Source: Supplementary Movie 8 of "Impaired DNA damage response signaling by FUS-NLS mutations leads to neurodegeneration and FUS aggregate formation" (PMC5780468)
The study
The authors grow spinal motor neurons from human induced pluripotent stem cells of healthy controls and of ALS patients with mutations in the FUS nuclear localization sequence, and test how DNA damage signalling relates to the state of the neurons.

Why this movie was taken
To film mitochondria in living axons after drugs were added for 72 h to only one side of a microfluidic chamber. Axons run through 900 µm microchannels, at 21 days. Left column: distal readout, by the channel exit; right: proximal readout, by the entry on the cell-body side. Rows, top to bottom: Ctrl mock; FUS mock; Ctrl + PARP1 inhibitor proximal; same, distal; FUS + PARG inhibitor proximal; same, distal; FUS + DNA-PK inhibitor proximal; FUS + AdOx (arginine methylation inhibitor) proximal. JC-1 dye: red, mitochondria with intact membrane potential; green, compromised. The matching figure uses lines Ctrl1 and FUS R521L; the movie does not name them. Clock 0 to 119.4 s, about 0.6 s per frame. Scale bar 10 µm.

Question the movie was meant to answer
Do mitochondrial movement and membrane potential differ between lines, treatments, side of drug addition and axon position?

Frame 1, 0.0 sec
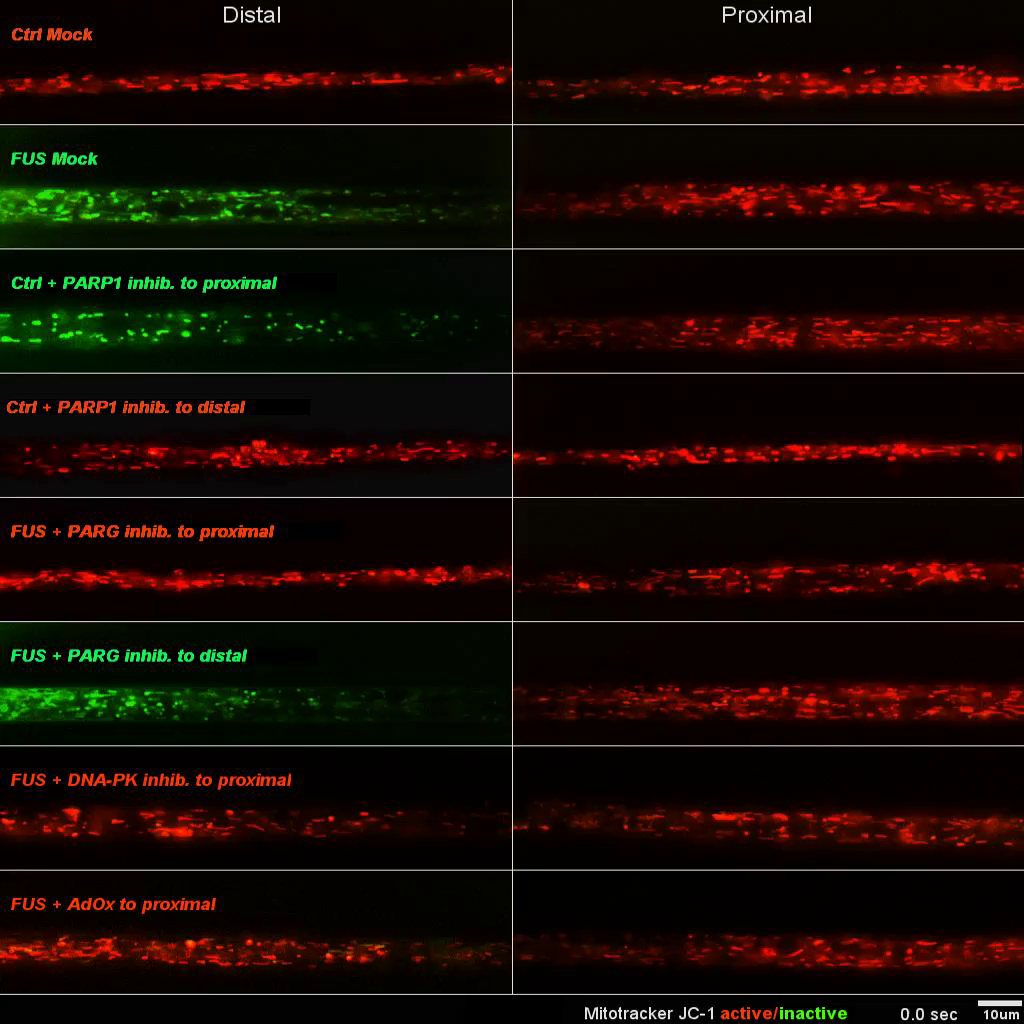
Each microchannel holds a bundle of motor axons packed with mitochondria, which the soma supplies by kinesin transport and retrieves by dynein. Respiration keeps their inner membranes polarised, so JC-1 accumulates and aggregates; where potential falls, the dye stays monomeric. The distal axon, far from the nucleus, depends most on this supply.

The drugs act on nuclear pathways. From other work, PARP1 builds poly(ADP-ribose) at DNA breaks and so recruits FUS, while PARG removes it. DNA-PK can phosphorylate FUS and promote its cytoplasmic retention, and arginine methylation weakens its transportin-dependent nuclear import. Dosing one side asks whether the soma or the axon matters.

After 72 h, every proximal bundle holds polarised mitochondria, many of them rod-shaped. Distally, mitochondria are depolarised in untreated FUS axons, in control axons whose somata received PARP1 inhibitor, and in FUS axons given PARG inhibitor only distally. In the PARP1-inhibited controls they look sparser and rounder, perhaps fragmented. Distal potential is preserved in FUS axons given PARG, DNA-PK or methylation inhibitor on the soma side, and in controls given PARP1 inhibitor distally. This pattern suggests the soma, probably through nuclear repair signalling, governs distal mitochondrial health. One frame cannot show whether the organelles move.

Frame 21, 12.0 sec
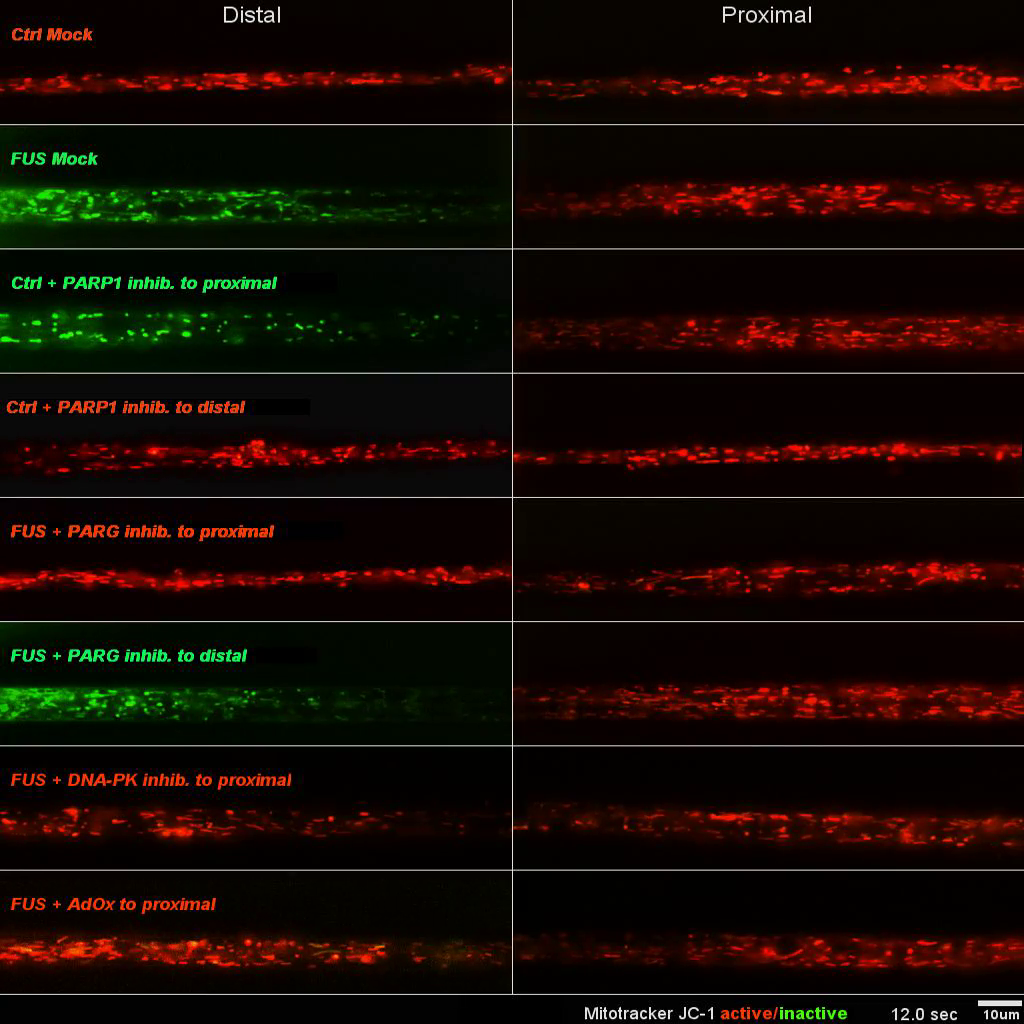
The axons that keep their membrane potential are already running long-range mitochondrial transport in both directions during these 12 s, while most of their mitochondria stay docked, partly through syntaphilin. In the published layout of these chambers the soma lies toward the proximal side of every panel (PMC6233479), so direction can be read. In untreated FUS axons, proximally, one mitochondrion travels about 19 µm anterograde at 1.6 µm/s, as expected of kinesin; FUS axons whose somata received AdOx also send one distally through the proximal bundle. In controls given PARP1 inhibitor distally, one runs about 16 µm retrograde through the proximal bundle, which fits dynein. In the distal AdOx bundle, a rod with mixed JC-1 signal appears at about 5 s and heads toward the soma.

Depolarised distal mitochondria show no such runs. In controls given PARP1 inhibitor at the soma and in FUS axons given PARG inhibitor distally, nearly every mitochondrion keeps its place. Low ATP or motor detachment could explain this, but 12 s is too short to call it arrest. No bundle switches JC-1 state, so the depolarisation appears sustained. AdOx-treated distal axons also show some monomeric JC-1, so their rescue may be incomplete.

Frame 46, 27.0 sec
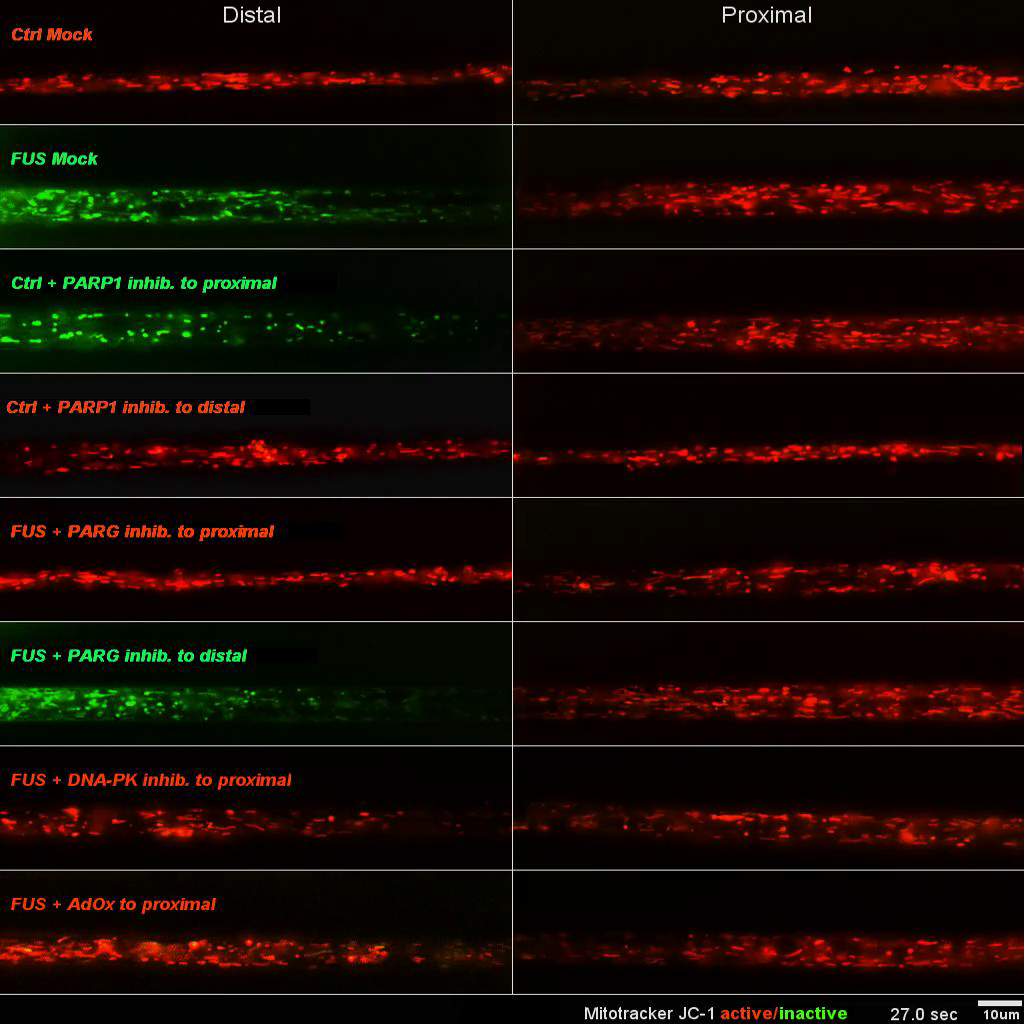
The difference in mobility holds over a longer window: axons that keep their membrane potential carry mitochondria tens of micrometres, while depolarised distal axons barely move theirs. In FUS axons given DNA-PK inhibitor at the soma, a distal mitochondrion covers about 15 µm toward the soma in 12 s. In the AdOx-treated FUS axons, the mixed-signal rod continues retrograde through the distal bundle at about 1.2 µm/s, and a proximal mitochondrion runs about 18 µm anterograde in 12 s. Bundle outlines and neighbouring clusters hold still, so these are motor-driven runs, not axon bending. Untreated FUS axons still send mitochondria anterograde in their proximal part, so their motors are not failing along the whole axon.

In controls given PARP1 inhibitor at the soma, the round distal mitochondria keep essentially the same pattern. Most have moved well under 1 µm in 15 s, when a motor-driven run could cover 5–15 µm. Untreated FUS axons and those given PARG inhibitor distally are similarly static. Local ATP shortage, motor detachment or early axon degeneration could each cause this. JC-1 state is unchanged, so the movie cannot show whether depolarisation or stalling came first.

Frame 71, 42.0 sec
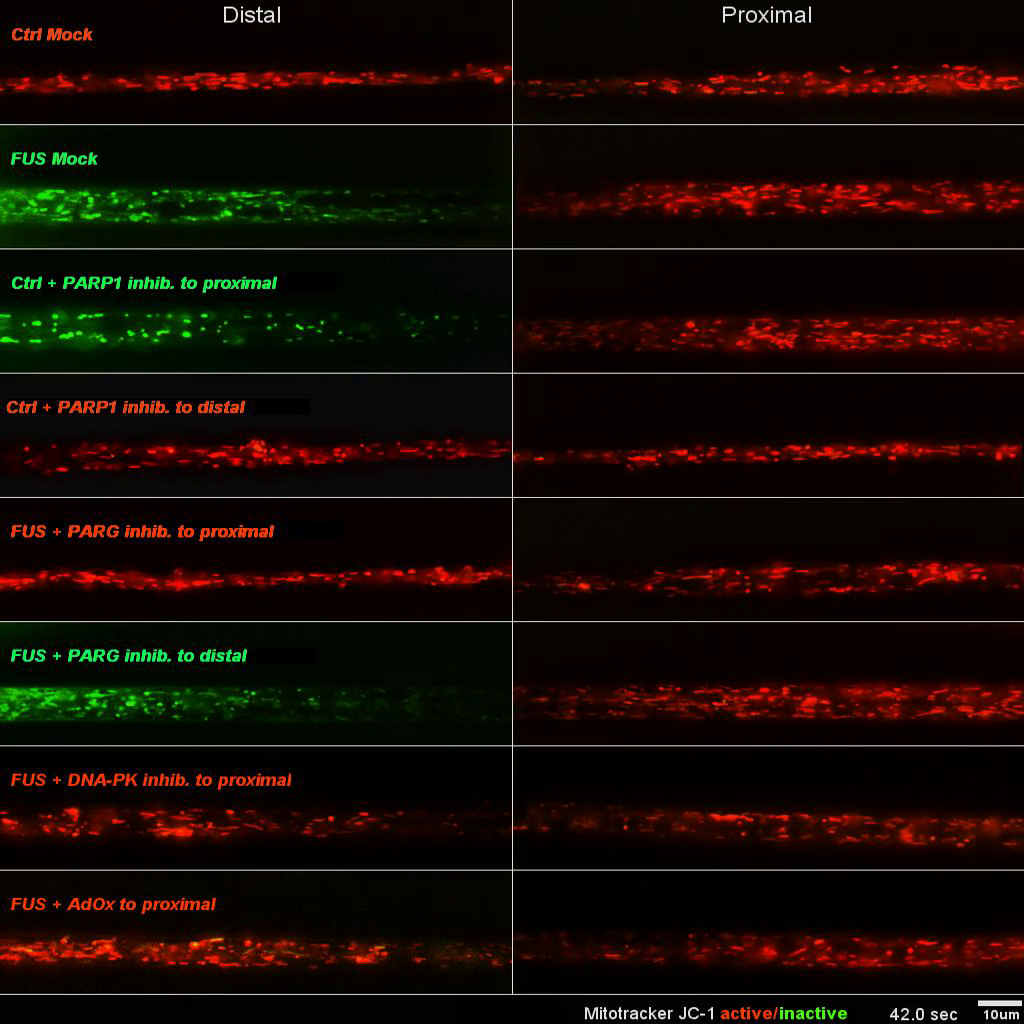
The axons continue the same behaviour, with the defect confined to the distal end. In controls given PARP1 inhibitor at the soma, a proximal mitochondrion moves roughly 15 µm toward the distal axon while a large round one stays put, yet the depolarised distal mitochondria hold nearly the same pattern for another 15 s. The proximal axon is nearest the drug but keeps polarised, mobile mitochondria, which argues against the inhibitor directly poisoning mitochondria or motors. A length-dependent failure originating in the soma fits better, as in dying-back axonopathies. FUS axons given PARG inhibitor distally show the same split, and those given it at the soma move mitochondria anterograde proximally. In untreated controls a docked proximal mitochondrion breaks away at about 38 s and runs anterograde, so docking is reversible.

In the AdOx-treated FUS axons, the mixed-signal rod has advanced about 16 µm further toward the soma. Depolarisation may help cause the stall elsewhere: in other neurons, PINK1 and Parkin can remove Miro from depolarised mitochondria, detaching them from motors. This movie cannot test that, since no bundle visibly switches JC-1 state.

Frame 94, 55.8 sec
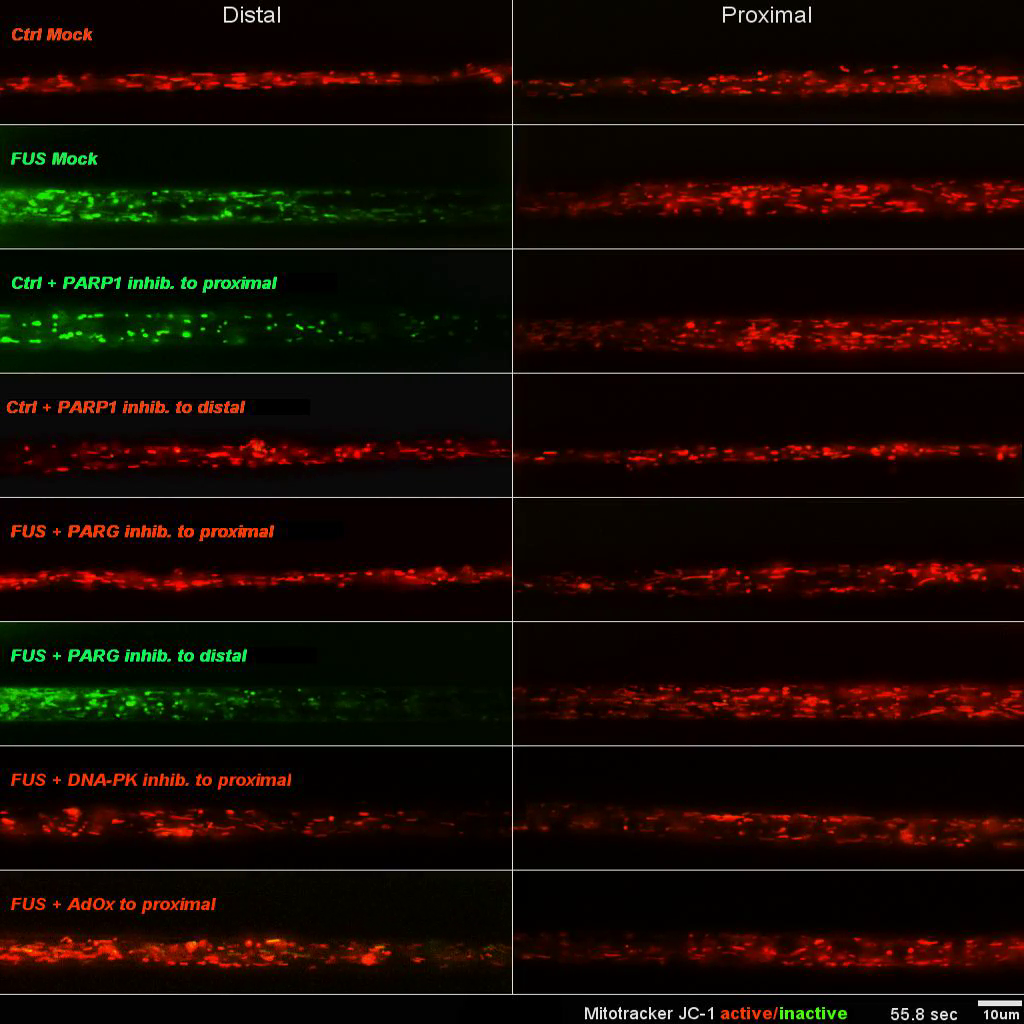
In FUS axons whose somata received AdOx, the mixed-signal mitochondrion has emerged from the crowded part of the distal bundle and continues a sustained, motor-driven run. The bright rod, carrying both monomeric and aggregated JC-1, advances about 13 µm in 14 s, near 0.9 µm/s. Its progress past clusters that stay put rules out bundle drift. It heads toward the soma in the published chamber layout (PMC6233479), so dynein is the likely motor, and the run could return a damaged organelle for repair or degradation. Polarised axons move mitochondria the other way too: in untreated controls one runs anterograde at about 1.3 µm/s through the proximal bundle, and another starts distally at about 47 s.

The rod's mixed signal suggests partial depolarisation, which need not stop transport. That weakens a simple link in which any loss of potential detaches mitochondria from motors. In untreated FUS axons one faint distal mitochondrion now creeps about 4 µm toward the soma, so transport there is not wholly abolished. The other depolarised distal mitochondria, there and in the two similar bundles, stay nearly fixed, perhaps because their energy or track defect is bundle-wide. JC-1 state remains unchanged in every bundle.

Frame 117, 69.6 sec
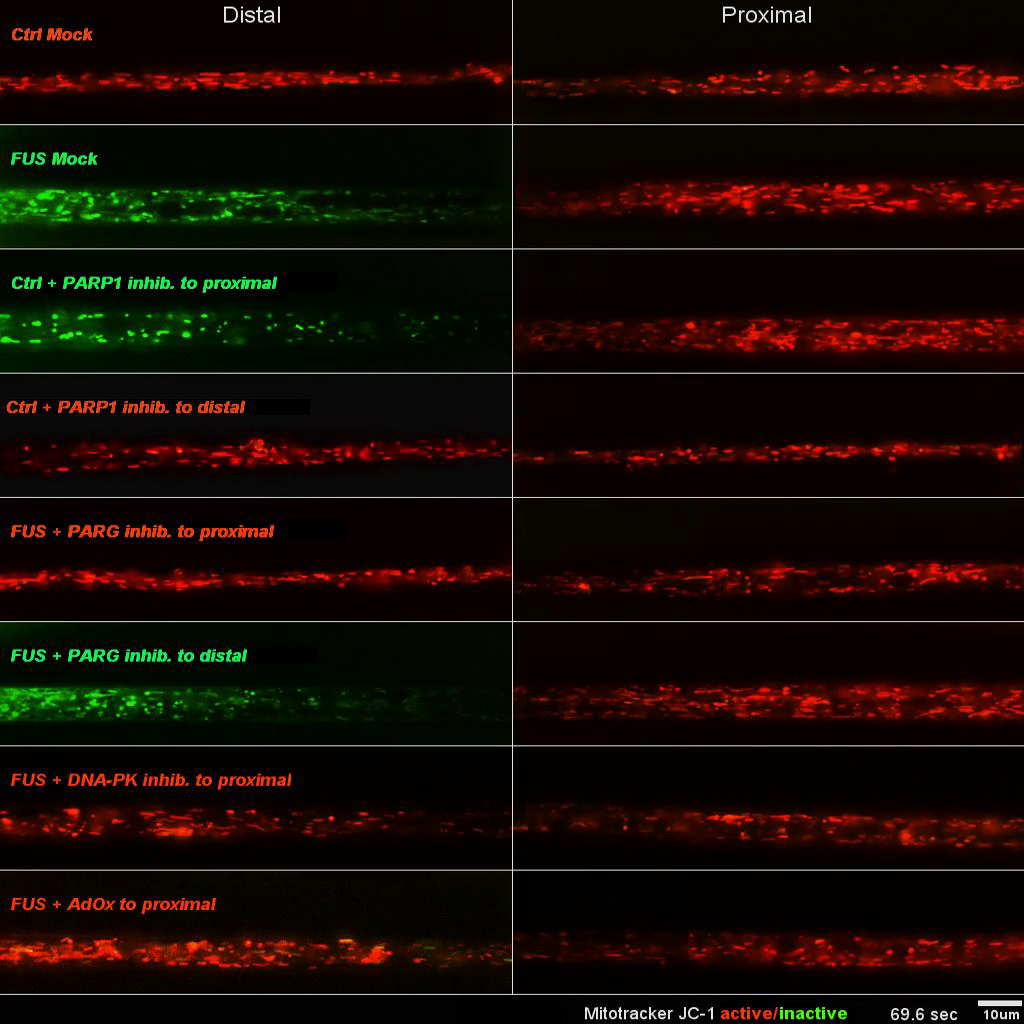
The run in the AdOx-treated FUS axons continues without reversal, so dynein is probably carrying this mitochondrion processively toward the soma rather than by brief tugs. It covers about another 17 µm of the distal bundle in 13.8 s, near 1.2 µm/s, making roughly 70 µm since it appeared near 5 s. At least one microtubule route is therefore usable over that distance in an FUS axon, and ATP and motors suffice there. In the same bundle a mitochondrion with mostly monomeric JC-1 travels about 13 µm the opposite way, toward the axon end, so low potential does not dictate a retrograde course. Other work also found direction unrelated to potential (discussed in PMC4865487). FUS axons given PARG inhibitor at the soma carry a polarised mitochondrion about 20 µm anterograde at 1.4 µm/s in the same interval, so traffic resumes with other soma-side treatments too.

Most neighbours stay put, as expected for a docked majority. In untreated FUS axons the faint distal mitochondrion hops about 6 µm further toward the soma, well below 1 µm/s. FUS axons given PARG inhibitor distally and controls given PARP1 inhibitor at the soma show no run, and none of the three recovers potential.

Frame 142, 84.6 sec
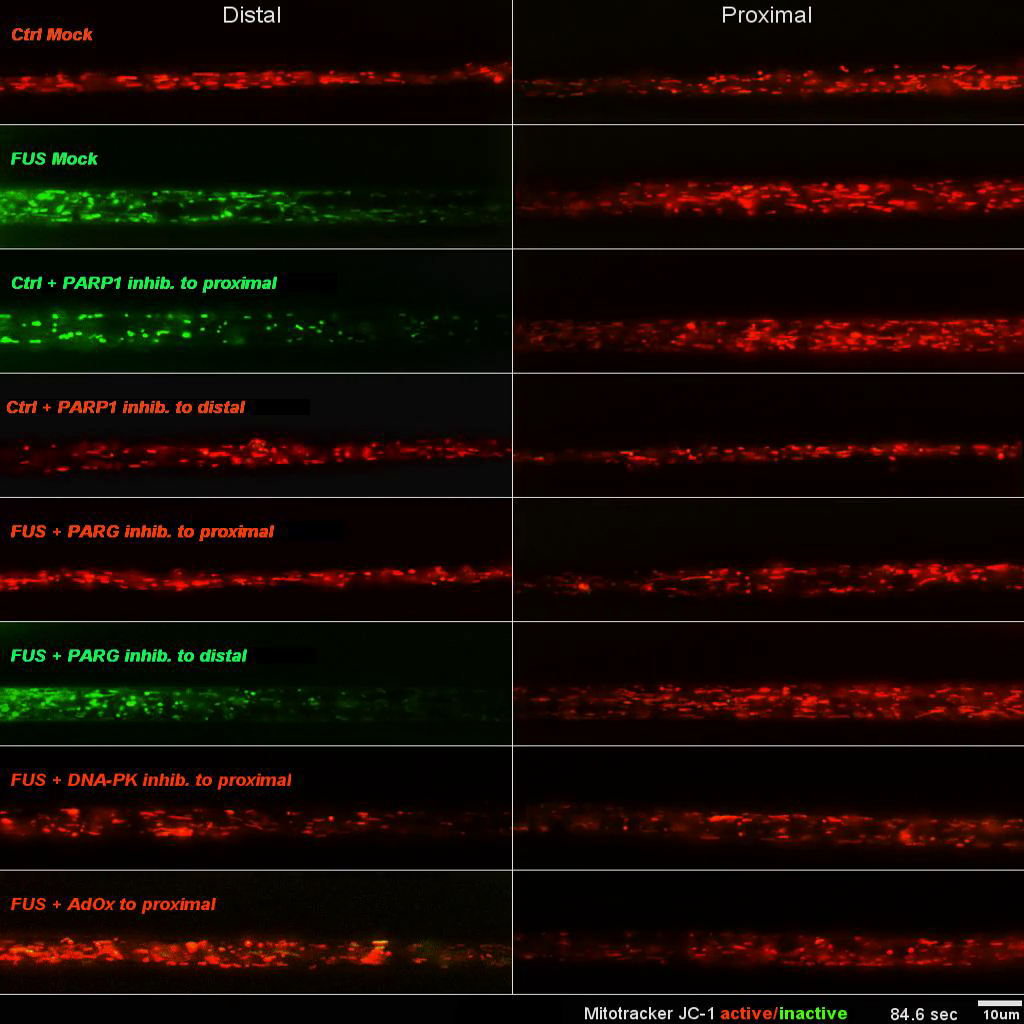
The runner in the AdOx-treated FUS axons pauses for about 8 s just short of a large stationary cluster and then resumes, so it has advanced only about 8 µm overall. By 84.6 s it is passing alongside the cluster at about 1.1 µm/s, on the same heading and with the same mixed JC-1 signal. Such cargoes commonly alternate runs and pauses as motors detach, oppose one another or meet obstacles; a local obstruction is possible, but it did not stop the cargo for long. The pause does not show that potential or ATP fell, since the mixed signal persists. While it waits, the monomer-rich mitochondrion moving toward the axon end passes it on a neighbouring track, so the bundle as a whole is not blocked.

In untreated controls a polarised mitochondrion runs about 28 µm toward the soma through the distal bundle at nearly 2 µm/s, showing how fast healthy distal transport can be. The three depolarised distal bundles keep nearly the same pattern apart from the slow, faint mitochondrion in untreated FUS axons. No bundle changes JC-1 state, which supports a defect established during the 72 h treatment or, in untreated FUS axons, already present before filming.

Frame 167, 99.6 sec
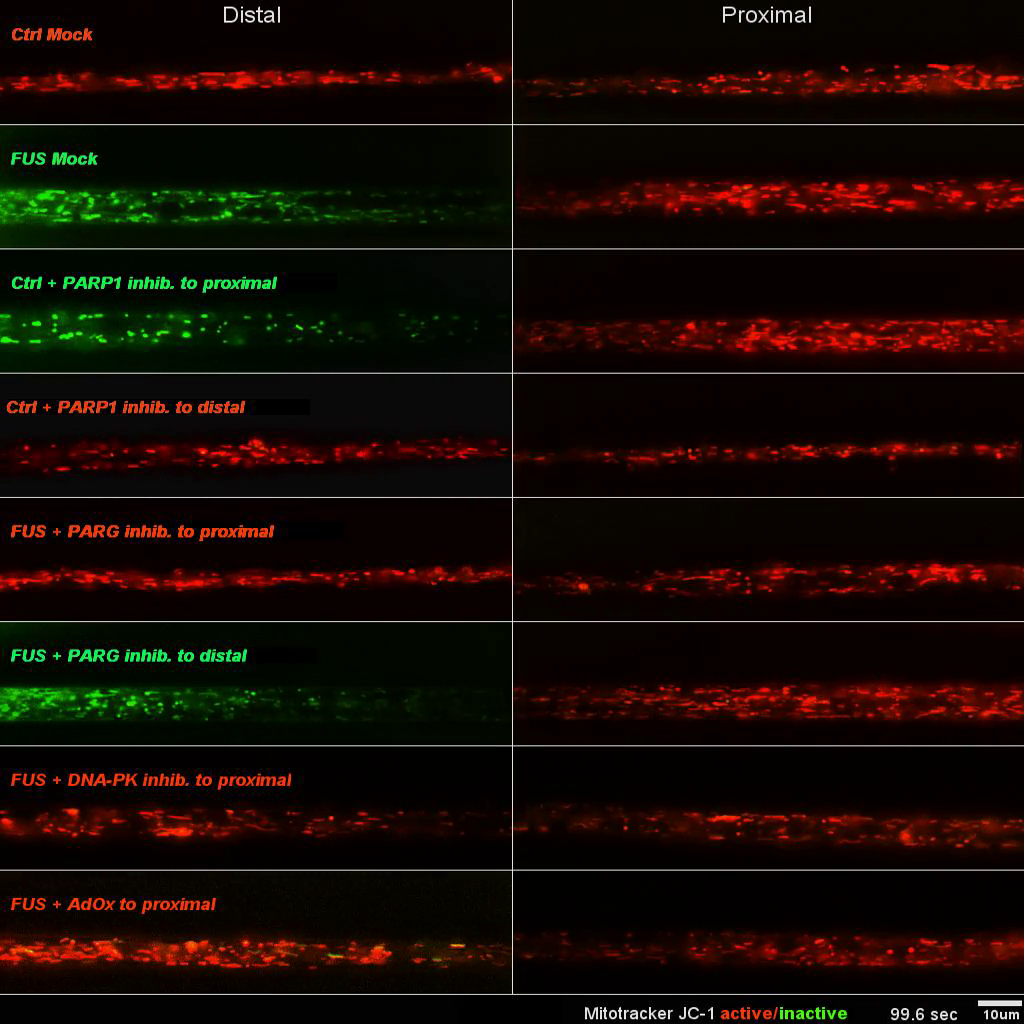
The mixed-signal mitochondrion in the AdOx-treated FUS axons leaves the large cluster behind and keeps running toward the soma. It covers about 17 µm of the distal bundle in 15 s, at about 1.2 µm/s until roughly 96 s and then more slowly, into a sparser stretch where it stands alone as a short rod. Its total since 42 s is about 55 µm with no reversal, as expected of a committed dynein cargo. Two mitochondria with mostly monomeric JC-1 move the opposite way in the same bundle: one passes the runner on a separate track at about 96 s, and another leaves the cluster at about 1.4 µm/s toward the axon end. Incomplete polarisation therefore permits fast transport in both directions, so monomeric signal alone does not mark mitochondria for return to the soma.

Docked neighbours hold their places. The control mitochondrion seen entering the distal bundle continues toward the soma. The three depolarised distal bundles show no comparable fast run and no recovery of potential; the faint mitochondrion in untreated FUS axons stops by about 90 s. Proximal bundles remain polarised.

